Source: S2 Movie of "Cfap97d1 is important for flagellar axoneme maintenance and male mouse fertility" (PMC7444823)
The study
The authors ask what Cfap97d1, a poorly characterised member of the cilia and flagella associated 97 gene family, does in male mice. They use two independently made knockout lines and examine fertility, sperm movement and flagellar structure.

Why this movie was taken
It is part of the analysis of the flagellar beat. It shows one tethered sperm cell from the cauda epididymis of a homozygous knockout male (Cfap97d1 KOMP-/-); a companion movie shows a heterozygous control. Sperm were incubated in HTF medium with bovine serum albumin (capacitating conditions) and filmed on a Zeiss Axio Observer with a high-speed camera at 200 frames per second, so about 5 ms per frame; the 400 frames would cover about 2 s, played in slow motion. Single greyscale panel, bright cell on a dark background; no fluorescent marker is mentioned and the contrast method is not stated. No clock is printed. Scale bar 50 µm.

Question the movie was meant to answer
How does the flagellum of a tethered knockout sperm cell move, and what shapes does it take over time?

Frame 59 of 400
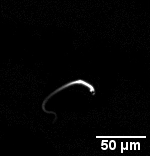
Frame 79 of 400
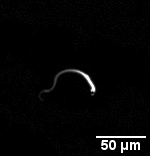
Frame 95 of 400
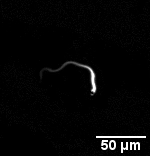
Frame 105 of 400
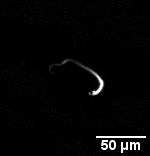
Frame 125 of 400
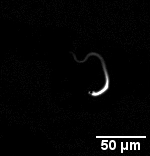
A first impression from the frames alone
The distal tail runs its own fast, short-wavelength beat, several cycles per midpiece swing. Seen: same-direction bends appear just beyond the one-sided midpiece curve and move tipward by about 4-8 µm between consecutive frames (58-59, 79-80, 125-126, 160-161). My notes give one bend every 15-25 ms, while the midpiece curls roughly every 65-200 ms. Known: mouse sperm usually show one dominant rhythm, with bends started near the head. The notes record a single 8-19 Hz rhythm in the heterozygous cell, so a clock error alone would not explain the difference. Inference: the principal piece may act as a second oscillator that starts when the midpiece cannot reverse. If so, wave initiation is not restricted to the flagellar base in this cell.

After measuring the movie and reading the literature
Sperm tail tip beats faster than its base
In one filmed knockout mouse sperm the outer tail sends out about 50 small waves per second while the part next to the head swings only about 5 to 10 times per second, a split the paper plots as an average over 27 cells but describes in words as a simple slowing.

This concerns one knockout and one control cell. Where the fast waves start, and why, is untested: that needs more cells, faster filming and a held midpiece.

A mouse sperm normally beats as one wave running from head to tip. The heterozygous cell does: 24-25 crests pass each of four points tested between 8 and 70 µm, each starting at the base in the kymograph. In the knockout cell the midpiece stays mainly curved to one side and reverses 14-16 times, at 55-285 ms intervals, while beyond about 30 µm 93-103 short waves pass, one per 20 ms. They are visible by eye, are 31-34 µm long and move tipward at a median 7.5 µm per frame. The first reader's observation is right, and it spans the whole movie.

The interpretation is partly supported. Followed headward, 80 of 104 distal crests are lost beyond 25 µm, 15 at 16-25 µm, and 9 reach 15 µm or less. There are 3 to 14 fast cycles per midpiece interval, without convincing locking. A planar drag estimate finds almost no power entering the tail across 25 µm, so passive whipping is unlikely.

Several results restrain the claim. The control tail is also mostly self-driven, so local power does not prove local initiation. Weak correlation with the tail persists inward to 14 µm, and the tangent next to the head wobbles coherently with it; a small base-started wave is not excluded. Fast waves are larger when the midpiece is straighter, and 9 of 16 reversals reach opposite curvature, against "starts when the midpiece cannot reverse". The trace-free check was weak. The absolute rate depends on the stated 200 fps; the difference between regions does not.

The paper already plots the population result. Fig 3I, 27 cells per genotype, shows knockout sperm near 8 Hz to 30 µm and near 30 Hz beyond 45 µm, against 13-20 Hz in heterozygotes. Yet the text says frequency was reduced at both 5-30 and 52-64 µm, and the Discussion says it was reduced. The movie fits the plot, not that sentence. Doublet 4 loss is a possible cause, unexamined in this cell.

Beyond the source, the nearest paper opened describes a secondary 23 Hz tip peak on an 11 Hz wild-type mouse beat, a harmonic. What is left as new is narrow: two unlocked rates together in one knockout cell. Per-cell kymographs of the 27 recordings would show how common it is.

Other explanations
1. One base-started fast wave, too small to see in the stiff midpiece, added to a slow change of bend (about 0.28). For: coherence at 4-8 µm of 0.59, weak correlation from 14 µm and 9 of 104 crests traced to 15 µm or less. Against: curvature there is near the control level and phase is nearly flat to about 20 µm. Not excluded.
2. Passive whipping of the tail by the midpiece (about 0.03). Against: almost no power crosses 25 µm in the drag estimate. That estimate ignores out-of-plane motion, and tracing jitter inflates the internal share.
3. Clock error or subsampling (under 0.05 for the ratio). The heterozygote at every third frame peaks at 56 Hz distally, so 50 Hz is provisional; it would scale both regions together and cannot create 14-16 against 93-103 events.
4. Aliasing (about 0.03). A 150 Hz tip-to-base wave would look alike at 4 frames per cycle; crisp tails and physiology argue against it, but exposure time is not stated.
5. Projection or tracing noise (about 0.03). The tail leaves the plane (end-on bright dots, frames 154 and 166), yet crest patterns correlate 0.93-0.98 across the four cited pairs.
6. Harmonic of the slow beat (about 0.03): 3-14 cycles per interval and no locking.

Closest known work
NEAREST: PMC7444823 (opened, Fig 3I viewed). Same: genotype and the averaged frequency step along the tail. Differs: text calls both regions reduced; no wave tracking. Left as new: that both rates coexist, unlocked, in one cell, and roughly where the fast waves become visible.
PMC6357160 SpermQ (opened, passages): tethered wild-type mouse sperm with 11 Hz along the entire flagellum and a secondary 23 Hz peak near the tip. Same: faster tip component, same software. Differs: secondary and about the second harmonic.
PMC5680276 (opened, passages): tethered human sperm at 20 Hz with a second harmonic, rotating about the tether. Differs: harmonic, not regional.
PMC7136151 Kif9 (opened, passages): mutant mouse sperm stalled to one side. Differs: no regional frequency in passages read.
PMC8536318 Spata33/calcineurin (opened, passages): inflexible midpiece. Differs: no distal rhythm in passages read.
PMC6679001 (opened, passages): proximal and distal asymmetry respond differently to cAMP; averages frequency over 15-60 µm.
PMC8159377 (opened, passages): tethered wild-type and Crisp2-null mouse sperm, about 7 Hz.
PMC10063217 (opened, passages): curvature-control model; no two-rate beat in passages read.
PMC11971395 (abstract only): trypanosomatid proximal-distal proteins set beat frequency.

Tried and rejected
Duplicate or spliced frames: none. Harmonic of the slow beat: no locking. Subsampling as sole cause: cannot change event counts between regions of one file. Same analysis on the heterozygote: recovers its visible base-to-tip beat and no dominant fast band. Fast waves starting when the midpiece is stuck bent: opposite correlation found. Power balance as proof of a second oscillator: rejected, because the heterozygote's tail is also mostly self-driven. Annulus measure: no sharp peak and fails beyond 40 µm radius. First tracing script did not finish and was replaced.

